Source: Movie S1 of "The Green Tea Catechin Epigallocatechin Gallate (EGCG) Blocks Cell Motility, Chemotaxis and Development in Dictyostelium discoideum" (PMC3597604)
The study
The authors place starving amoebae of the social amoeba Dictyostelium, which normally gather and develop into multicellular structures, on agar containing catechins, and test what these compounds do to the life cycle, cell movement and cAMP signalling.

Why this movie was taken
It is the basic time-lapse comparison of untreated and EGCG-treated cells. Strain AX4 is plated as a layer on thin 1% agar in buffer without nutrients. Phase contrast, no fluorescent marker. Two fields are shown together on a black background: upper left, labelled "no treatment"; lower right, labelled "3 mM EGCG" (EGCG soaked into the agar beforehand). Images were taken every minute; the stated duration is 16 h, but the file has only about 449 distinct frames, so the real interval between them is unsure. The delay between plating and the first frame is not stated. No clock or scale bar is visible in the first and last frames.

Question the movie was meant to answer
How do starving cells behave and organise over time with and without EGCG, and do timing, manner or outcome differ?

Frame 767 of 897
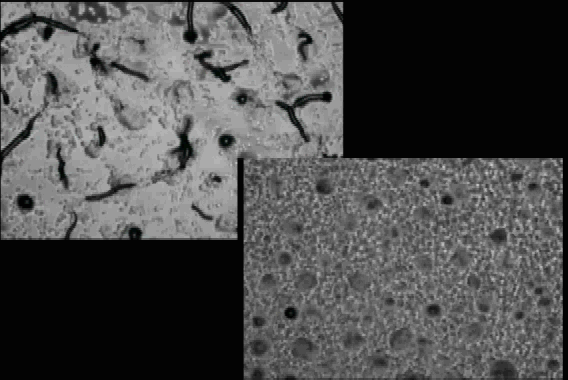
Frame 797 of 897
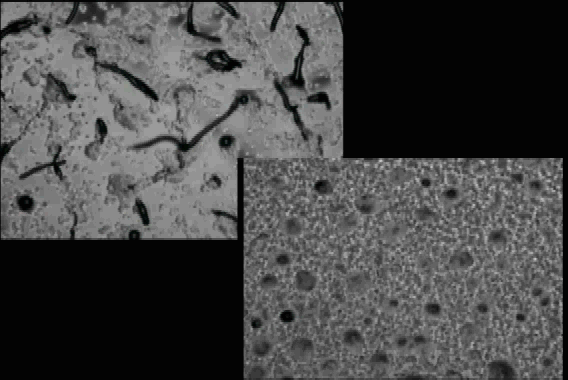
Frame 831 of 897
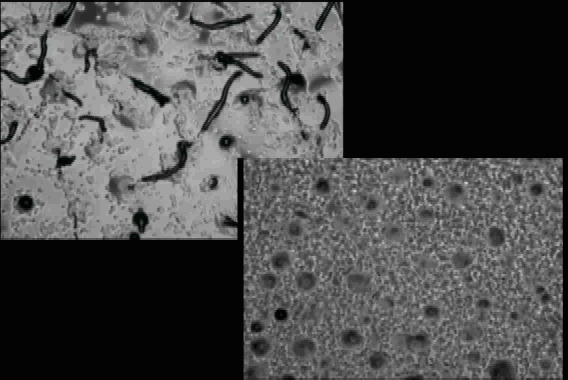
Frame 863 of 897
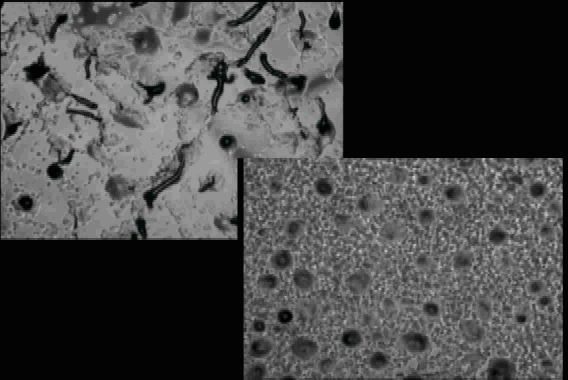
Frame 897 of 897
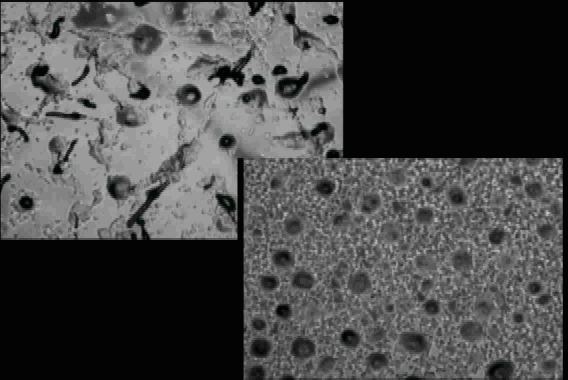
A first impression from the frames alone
Second-round rings form on the footprints of departed mounds. Pale residues mark these bases after the fingers leave, and by frame 897 at least three have darkened into rings or arcs within about one mound width of the original mound. The earlier notes report that cells gather again, but the close match to the old sites suggests something retained there: a rearguard of cells, slime sheath, adhesive matrix or a leftover signal source. Shed or late cells regathering is plausible from known biology; place memory is inference.

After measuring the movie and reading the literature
Some vacated mound bases darken into rings
In one field of starving amoebae, four spots at or beside mounds that had crawled away darkened hours later into new rings, three of them centred on the old mound; where the cells came from is untested.

What cannot be settled comes first. No cells are labelled, there is one field, and the flow test for incoming cells failed its positive control. The origin of the ring cells and any memory of the place are therefore untested. One test went against a general effect: across 29 usable mound footprints, late darkening was no greater than for shifted control patterns (0.043 versus 0.053, p=0.63).

What is seen: starving Dictyostelium mounds extend fingers that crawl off as slugs. Four sites in the untreated field, picked because they looked ring-like, were followed. By the last frame three are rings or discs and one is a ring/arc. Three of four lie 0.8-4.2 px from the mound centre at frame 529; the fourth is 14 px away, about one mound width, and overlaps the old mound body by only 38%. Drift is too small to matter. An automatic search found 17 persistent late grey patches, 10 within 10 px of a former mound; the median was 9.6 px against 19.8 for random positions, p=0.0002. That set includes some culminating structures and fluid, so it supports the position match without giving a rate. The authors' 16.0 h panel of the same field shows pale discs at old sites and the off-centre site as a compact dark body.

Footprints were already grey at frames 745-783, 0.49 of disc area against 0.11 elsewhere, and grey aprons surround tight mounds before the fingers leave. Two of the four sites keep a clear residue throughout, so nothing had to find its way back there. The other two were nearly bare at frame 745, then darkened three- to five-fold, and dark area grew at all four. That speaks against simple contraction of a remnant and leaves room for newcomers. Phase darkness does not count cells, and no sustained rotation or local loss of stray cells was found.

My reading, at about 55%, is that part of the mound stays behind and later thickens, with additions at some sites. Newcomers as the main source get about 30%; a retained cue about 10%.

The paper pictures these bodies in Fig. 2 but does not discuss them. The nearest paper I opened describes mutant mobile mounds leaving cells and sheath behind; another describes cells left in slug trails. What remains new is narrow: late ring darkening at some wild-type vacated bases. Movies S2 and S3 cannot test it.

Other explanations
1. Newcomers (stray or slug-shed cells) as the main source, about 30%. For: A and B nearly bare, then dark, and spreading; slugs pass near A and over C. Against: C and D had residue throughout; stray-cell texture shows no local depletion. Inflow 0.11 versus 0.007, control SD 0.14, but the method also missed known aggregation (0.028 versus 0.013), so it decides nothing.
2. Retained signal or adhesive cue ('place memory'), about 10%; it overlaps with 1, as a reason newcomers would settle there. For: position match. Against: residue already present makes it unnecessary at 2 of 4; A off site; no average footprint gain. No test of a cue could be run.
3. Passive sheath collapse, fluid or focus change, about 5%. For: no sustained rotation or other proof of live movement. Against: local progressive darkening while bare spots return to baseline; A becoming compact.
4. Chance position or drift: rejected for the patch set.

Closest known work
Nearest opened: PMC3783435 (dhkD mobile mounds; passages): mutant mounds leave cells in flattened cellulose-sheath trails. Same: a mound departs leaving cells and sheath. Differs: mutant; no later thickening or ring in the passages read.
PMC4627915 (Jack 2015; passages): slugs leave prestalk cells in the slime trail; sloughed cells can seed colonies if food is present (citing Bonner 1953, Sternfeld 1992, Kuzdzal-Fick 2007, not opened). Differs: trail, not mound base.
PMC4184345 (opened, one passage): non-aggregating cells, a possible source of newcomers.
Abstract only: PMC2726288 (stlB slugs break up, leaving an immotile prespore mass), PMC7081983 (loners).
Left as new: late darkening of some wild-type vacated mound bases into rings, seen at four selected sites in one field.

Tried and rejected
Tests the claim needs. Position versus chance: run, supports. Drift: run, not the cause. Excess gain on all footprints: run, AGAINST (p=0.63). Residue before ring: run, clear at 2 of 4. Inflow of cells: run, positive control failed, discarded. Local stray-cell depletion: none seen. Rotation: none sustained, mean shift under 0.3 degree per 2 frames. In-place contraction: dark area grew at 4 of 4, against. Labelled cells, cue removal and a replicate field: cannot be run. One segmentation script crashed and was rerun. Eight title/abstract searches found no report of rings on vacated mound sites.

